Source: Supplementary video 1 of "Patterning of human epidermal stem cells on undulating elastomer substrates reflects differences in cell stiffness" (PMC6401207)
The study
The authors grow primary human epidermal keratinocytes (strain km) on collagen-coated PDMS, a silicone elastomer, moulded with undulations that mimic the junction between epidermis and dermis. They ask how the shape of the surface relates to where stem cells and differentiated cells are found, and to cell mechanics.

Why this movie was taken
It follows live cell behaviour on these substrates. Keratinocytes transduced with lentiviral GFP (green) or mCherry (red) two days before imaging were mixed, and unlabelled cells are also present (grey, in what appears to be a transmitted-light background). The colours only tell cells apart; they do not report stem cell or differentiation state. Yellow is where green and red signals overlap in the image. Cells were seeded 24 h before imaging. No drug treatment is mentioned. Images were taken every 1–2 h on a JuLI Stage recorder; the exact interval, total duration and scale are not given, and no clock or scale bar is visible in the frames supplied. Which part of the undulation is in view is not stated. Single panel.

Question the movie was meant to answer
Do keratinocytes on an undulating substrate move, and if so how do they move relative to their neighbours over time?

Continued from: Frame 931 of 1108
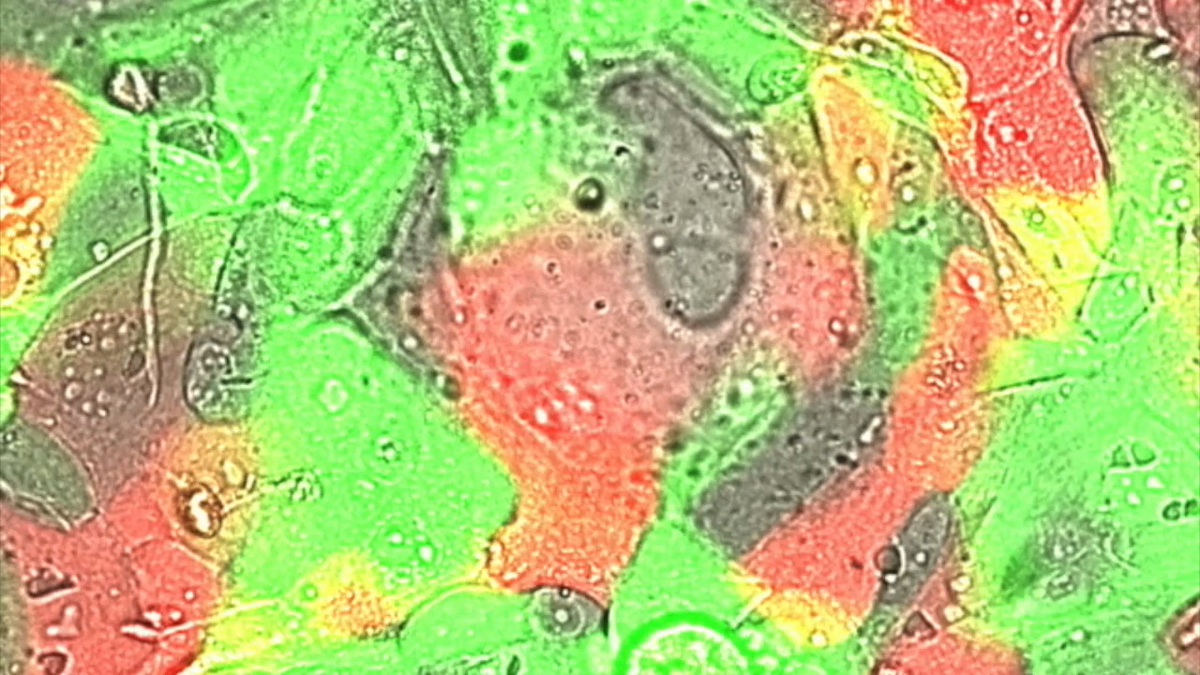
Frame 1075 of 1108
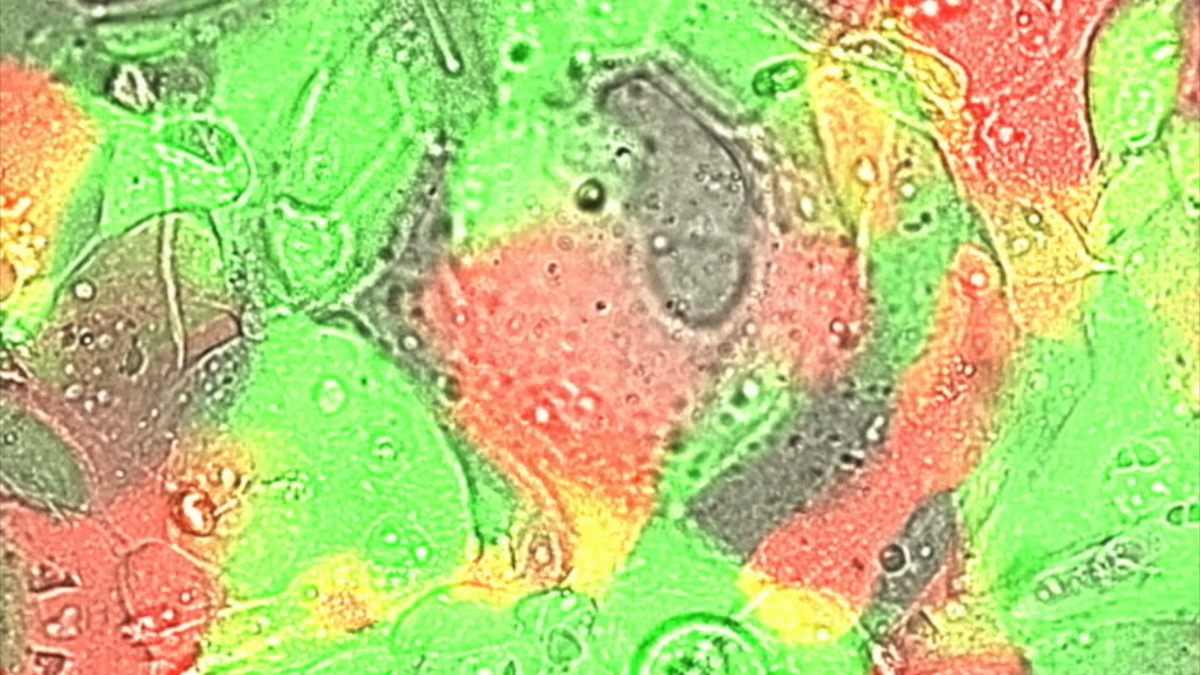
The keratinocytes are renegotiating borders around a central group that still holds its place, mostly by sliding over or under one another. GFP signal covers the unlabelled cell at the mCherry tongue's tip, then spreads across the tongue itself. The mCherry signal persists beneath it, so the tongue is overlapped there rather than driven back. GFP later clears from part of the tongue and gathers on its other flank, showing that this overlap is mobile. Only the side facing the broad GFP cell truly gives way: a GFP strip wedges in, and that cell's flank rounds into a smooth, convex edge. A rounded lobe with what looks like a nucleus remains at the narrowed side.

On the far side, the dim mCherry cell spreads. The straight strand above it gives way to a domed border, so it was perhaps this cell's taut margin. In a single image near frame 971, a granular cell above the unlabelled cell rounds up sharply, and by the next it has collapsed, leaving a small body at the junction; shedding or a brief mitotic rounding would fit. Late on, the dim mCherry cell sends a narrow, sharp-edged process across the shrinking unlabelled cell. The other strand persists as borders shift, favouring a fibre or debris lying on the sheet.

GFP overlap at the mCherry domain's lower end weakens, while a compact GFP cell squeezes down alongside. The GFP sphere leaves view near 1007 and is back by 1053, which fits loose attachment.

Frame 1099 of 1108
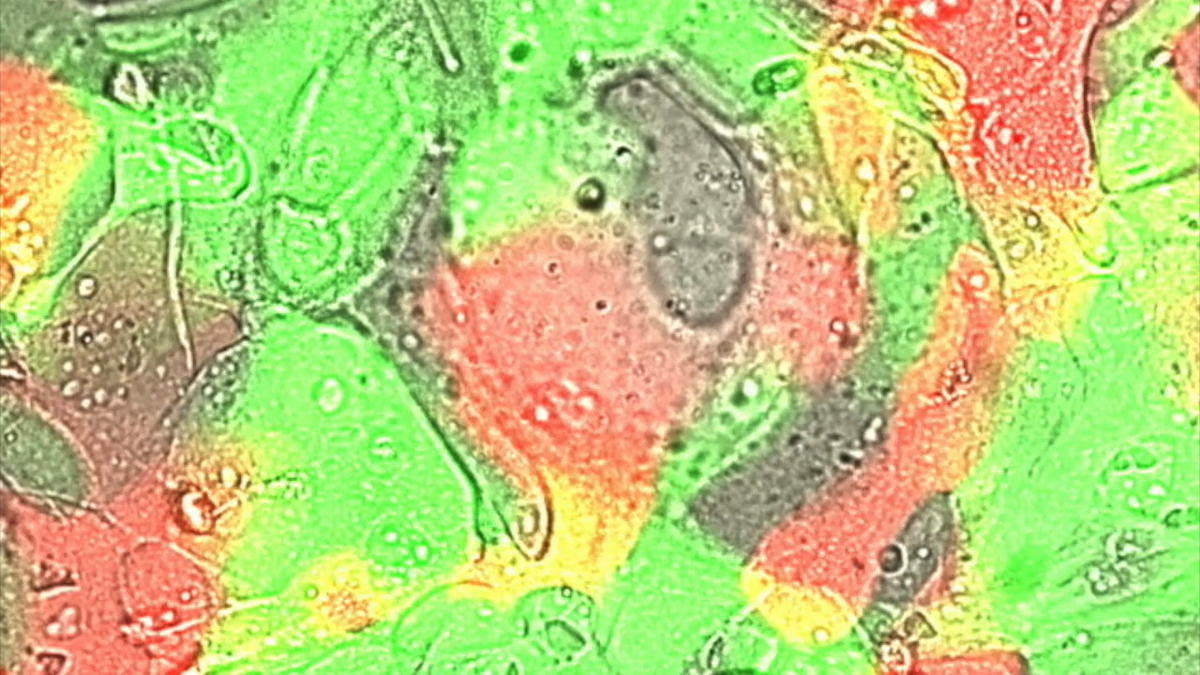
The keratinocytes are still sliding between one another, and a loosely held cell moves out of the scene. The sharp-rimmed GFP sphere beneath the passage stays round, then is gone by the last image, leaving no recognisable daughters. It uncovers the same small irregular outline that showed when it was away before, so it was probably resting on the sheet and moved off; rupture is less likely.

The compact GFP cell beside the mCherry domain moves down along it and gains a straight, sharp lower border, consistent with tension, while another mCherry cell enters behind it. This looks like cells following one another along a neighbour's edge.

At the tongue's end, the lobe with a nucleus-like body gains a sharp, curved margin and draws up slightly toward the central group. GFP signal fills the area around it, but mCherry remains beneath, so GFP lamellae are overlapping the tongue's tip rather than replacing it. The dim mCherry cell's process keeps its hold across the unlabelled cell and has broadened slightly, so this protrusion is not withdrawn. The central group still holds its place.

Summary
Keratinocytes in a cohesive sheet crawl with lamellae, contract, and remodel junctions, so neighbours change while the layer stays joined. Those mechanisms are inferred, since only cell shapes and identity labels are visible. At frame 1 part of the surface is thinly covered. By frame 349 cells fill the view, and GFP, mCherry and unlabelled cells curve around a central group, where a GFP cell threads a tongue between mCherry neighbours. By frame 502 that passage is pinched, the mCherry arm is shortening, and small cells are crossing larger ones. From then to frame 1099, the central group hardly changes while cells around it still exchange ground: an mCherry tongue advances until about 709, retracts until about 851, and is then overlapped by GFP neighbours with its mCherry signal still present. Cells also turn over. Two probable divisions occur near 209–251, a GFP cell probably dies from 349, and an mCherry cell from 803 to 839, none opening a visible gap. The file holds 93 different images, each shown for about 12 frames. At 1–2 h apart they span roughly four to eight days, with a probable interruption and refocus at frame 359.

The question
Yes: keratinocytes move on this substrate, mostly by sliding past, between and sometimes across neighbours rather than travelling as one rigid sheet. Frames 1–349 show the largest rearrangement, frames 349–502 the threading and crossing, and frames 646–1099 the border shifts, many reversible. Substrate specks stay nearly fixed apart from one jump of the whole field at 359, so stage drift is not the main cause. Movement is uneven and slows with time: image-to-image change in the labels falls to about a quarter or less of its early value in and around the central group, and to about half farther away. The movie answers the question clearly for relative movement, but only partly overall. It cannot show whether undulations guide movement, because the relief is not marked, no flat control is shown, and there is no length scale.

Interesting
1. The central group is always the least mobile region and is nearly static from about 502, while the surrounding sheet slows but keeps moving. It probably lies on one of the rounded relief features seen in the companion movie. Crowding, stronger adhesion, differentiation or the relief itself could explain its arrest, which is clear although its cause is not. In related work, stem-cell clustering on relief depends on intercellular adhesion and Rho kinase (PMC6388717). Mapping topography, tracking nuclei on flat and undulating PDMS, and staining afterwards for integrin β1 and involucrin would help.

2. GFP and mCherry signals overlap and then separate, as beside the arm, along the mCherry domain and over the tongue (399–1099). The mCherry signal persists under the GFP, so cells probably crawl over or under one another. This could precede stratification, for which delamination is one known route (PMC5849617). I am moderately confident, since out-of-focus light and rising display brightness, which also lightens unlabelled cells, broaden overlap. Confocal z-stacks with membrane labels would test it.

3. Two cells appear to die without a hole opening: a GFP cell blebs, condenses and loses its signal (349–502), and an mCherry cell rounds, fragments and loses its signal (803–839). In other epithelia, neighbours seal such sites with lamellipodia and an actomyosin ring (PMC7810754); here another layer may already lie beneath. Death is fairly likely; how the sites stay closed is a guess. Caspase-3 and membrane-integrity dyes with z-stacks could separate apoptosis, lysis and shedding.

